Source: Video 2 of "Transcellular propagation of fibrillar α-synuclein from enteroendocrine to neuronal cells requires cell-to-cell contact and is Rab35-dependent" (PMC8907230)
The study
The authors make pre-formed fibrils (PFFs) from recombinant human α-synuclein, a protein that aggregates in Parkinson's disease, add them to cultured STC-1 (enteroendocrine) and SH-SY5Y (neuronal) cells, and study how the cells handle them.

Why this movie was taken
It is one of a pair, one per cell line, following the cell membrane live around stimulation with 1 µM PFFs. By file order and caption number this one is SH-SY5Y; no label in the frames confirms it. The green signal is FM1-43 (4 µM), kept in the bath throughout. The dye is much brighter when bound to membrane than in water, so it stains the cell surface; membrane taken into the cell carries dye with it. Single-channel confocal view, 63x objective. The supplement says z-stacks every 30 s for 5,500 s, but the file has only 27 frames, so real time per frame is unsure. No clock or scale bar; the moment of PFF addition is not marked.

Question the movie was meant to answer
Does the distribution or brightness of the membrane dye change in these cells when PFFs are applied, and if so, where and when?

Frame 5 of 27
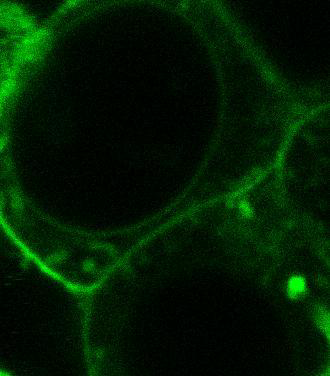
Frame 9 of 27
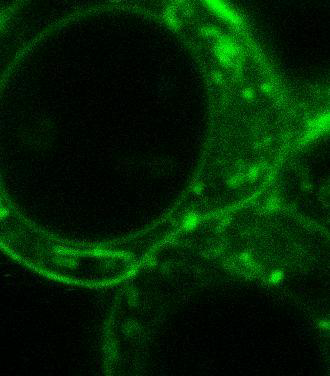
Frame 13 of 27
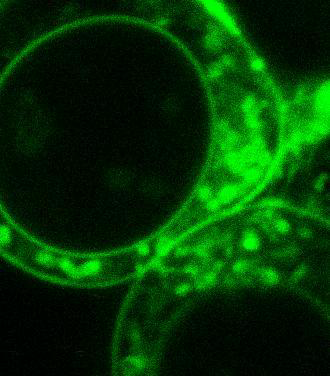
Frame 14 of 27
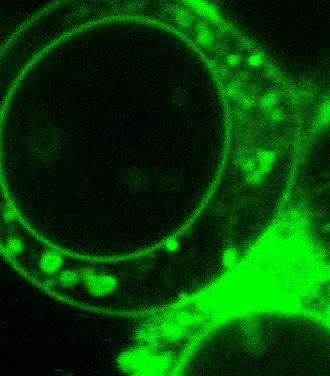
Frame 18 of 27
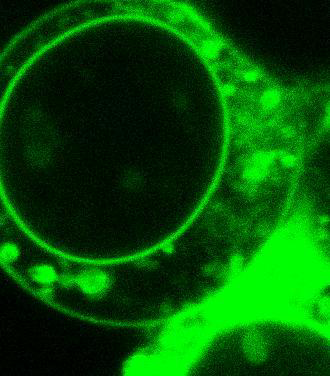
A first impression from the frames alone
The lower cell's organelles round up before the cell suddenly floods with dye. Seen: in frames 10-11 the lower cell's stained bodies include short rods and irregular threads. By frames 12-13 most are rounder, larger and better separated, and some have paler centres. At frame 14 the cytoplasm saturates and stays that way. The earlier notes found overall signal level before the flood, but the organelle shapes were already changing. Known: calcium or energy stress makes mitochondria and endolysosomes round up and swell, and cationic styryl dyes can stain mitochondria once inside a cell. Inference: internal injury, perhaps calcium entry through a small leak, may precede gross barrier loss, so the flood would be a late step. Sharper focus at frame 13 is the main alternative.

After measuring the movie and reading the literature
Organelle rounding does not single out flooding cell
In the one cell that suddenly filled with dye, its stained bodies looked a little rounder just beforehand, but only two of four that could be followed rounded while two lengthened, and a neighbour's bodies rounded far more clearly without a sudden flood.

First, the tests that could not be run or came out against a claim. Optical section (needs z-stacks), organelle identity, calcium, viability and PFF dependence cannot be tested from this file. The first reader's claim fails on the tracked bodies and on the neighbour. My own earlier artefact explanation also lost ground: brightening frames 10-11 does not make their bodies measure rounder, and blur does so only at 2-3 px.

One cell of the two measured floods abruptly. Its cytoplasm climbs from 56 to 74 over frames 10-13 and reaches 159 at frame 14. Just before, the population of stained bodies is less elongated than in frames 10-11 (median aspect ratio 1.56 against 2.18), with p<0.05 in 8 of 15 settings and reversal in 3. Yet frames 8-9 are already at 1.63, and in 0 of 15 settings do frames 12-13 show significant rounding relative to them. Followed one by one, 2 of 4 bodies round and 2 of 4 elongate. Group diameter does not grow, although one body enlarged between frames 8 and 11; pale centres were found in 0 of 15 bodies.

The neighbour shows what clear rounding looks like. Threads below its nucleus become round thick bodies, aspect ratio 8.4 at frame 9, 4.1 at 11, 1.7 at 12, 1.4 at 14. This is one cell with two to four bodies per frame. It does not flood abruptly for at least nine frames afterwards. It does gain dye, brightening during the same frames and becoming partly saturated from frame 24, so it is not a healthy control; a shared stress with different outcomes remains possible. In the STC-1 movie no sudden flood was seen in the cell measured (0 of 1 movie repeats).

The source paper prints the neighbour's change. Fig 3d's 7, 8 and 9 min panels match frames 9, 11 and 14 by eye and are called vesicle formation. Almost all of the flooded cell is outside the crop, and Fig 3e is an average. The lower cell is not discussed in the passages read.

The nearest opened paper is PMC11633230, where calcium-linked organelle fragmentation precedes membrane permeabilization in HeLa cells, with markers. Rod-to-spheroid mitochondria (PMC5762872) and FM1-43 flooding of damaged cells (PMC12338662) are also known. Nothing new is established here.

Verdict: flood real in one cell; a coherent rounding step before it not shown; injury as its cause untested. What merits follow-up is that published 'budding' bodies sit beside a cell that floods.

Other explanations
1. Real, modest rounding from stress shared by both cells, not a predictor of flooding (about 38%). For: upper-cell rods become round bodies at the same time; 2 of 4 lower bodies round; gain and mild blur do not mimic it. The upper cell's cytoplasm also rises then, 83 to 110 to 158 (f11-13), consistent with shared injury. Against: 2 of 4 elongate; no stable rod baseline.
2. Injury inside the lower cell leads to barrier loss, the first reader's idea (about 8%). For: this order is known elsewhere (PMC11633230). Against: the 1 neighbour rounds more and does not flood abruptly for at least 9 frames; its right cytoplasm is 158 at f13, 112 at f14, and saturation is at most 7.4% to f23, then jumps to 21% at f24 and 62% at f27. That late rise means it may be a slow or delayed case, so this is evidence against prediction at this time scale, not a refutation. Calcium, viability, organelle identity: not testable here.
3. Endocytic budding and endosome growth, the authors' reading (about 4% for the lower-cell change). For: about 80% of fixed FM1-43 dots carry PFFs (Fig 3g). Against: no tracked surface origin.

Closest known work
NEAREST: PMC11633230 (passages opened): in HeLa cells a bacterial effector causes calcium influx, then ER and mitochondrial fragmentation and mitochondrial swelling, before membrane permeabilization. Same: the proposed order. Differs: stimulus, cell, identified organelles, calcium sensors, controls. Left as new: nothing established; only an unproven possibility that fibril-exposed SH-SY5Y cells do the same.
PMC5762872 (passages opened): uncoupled mitochondria change from tubes to spheroids within minutes without fission. Same: rod-to-round shape. Differs: identified mitochondria, no flood.
PMC12338662 (passages opened): FM1-43 floods damaged or permeabilized endothelial cells and stains internal membranes. Differs: histones; no organelle rounding in the passages read.
PMC10539356 (passages opened): extracellular alpha-synuclein oligomers damage SH-SY5Y plasma membrane. Differs: oligomers, no organelle sequence in the passages read.
PMC10657445 (passages opened): NINJ1 permeabilization, which its abstract puts after metabolic death. No such imaging sequence in the passages read.
PMC13273258 (opened, no keyword match; abstract): fibrils increase mitochondrial-derived vesicles in SH-SY5Y, by electron microscopy; no flood.

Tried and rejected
Population rounding over 15 settings: not robust, not monotonic. Group size growth: not found. Hollow centres: 0 of 15; the ring test overlaps between real STC-1 rings and dark gaps, so it cannot exclude small rings. Gain as sole cause: rejected; blur as sole cause: only at 2-3 px. My earlier reading of dye loading as an artefact is withdrawn. Gaussian fits: crescent after f14 diverged from saturation, some lower-cell fits had negative backgrounds and gave widths growing to 17-22 px; replaced by half-maximum measures. Membrane width as focus proxy, 9 to 17 px: unreliable, but does not exclude section change. Nuclear edges as section proxy: upper-nucleus values noisy, possibly catching the cell edge; lower-nucleus top y 285 (f9) to 301 (f10-11) to 295 (f13); frame 14 value spoiled by flood staining. Lower-patch contrast and local correlation do not isolate focus.

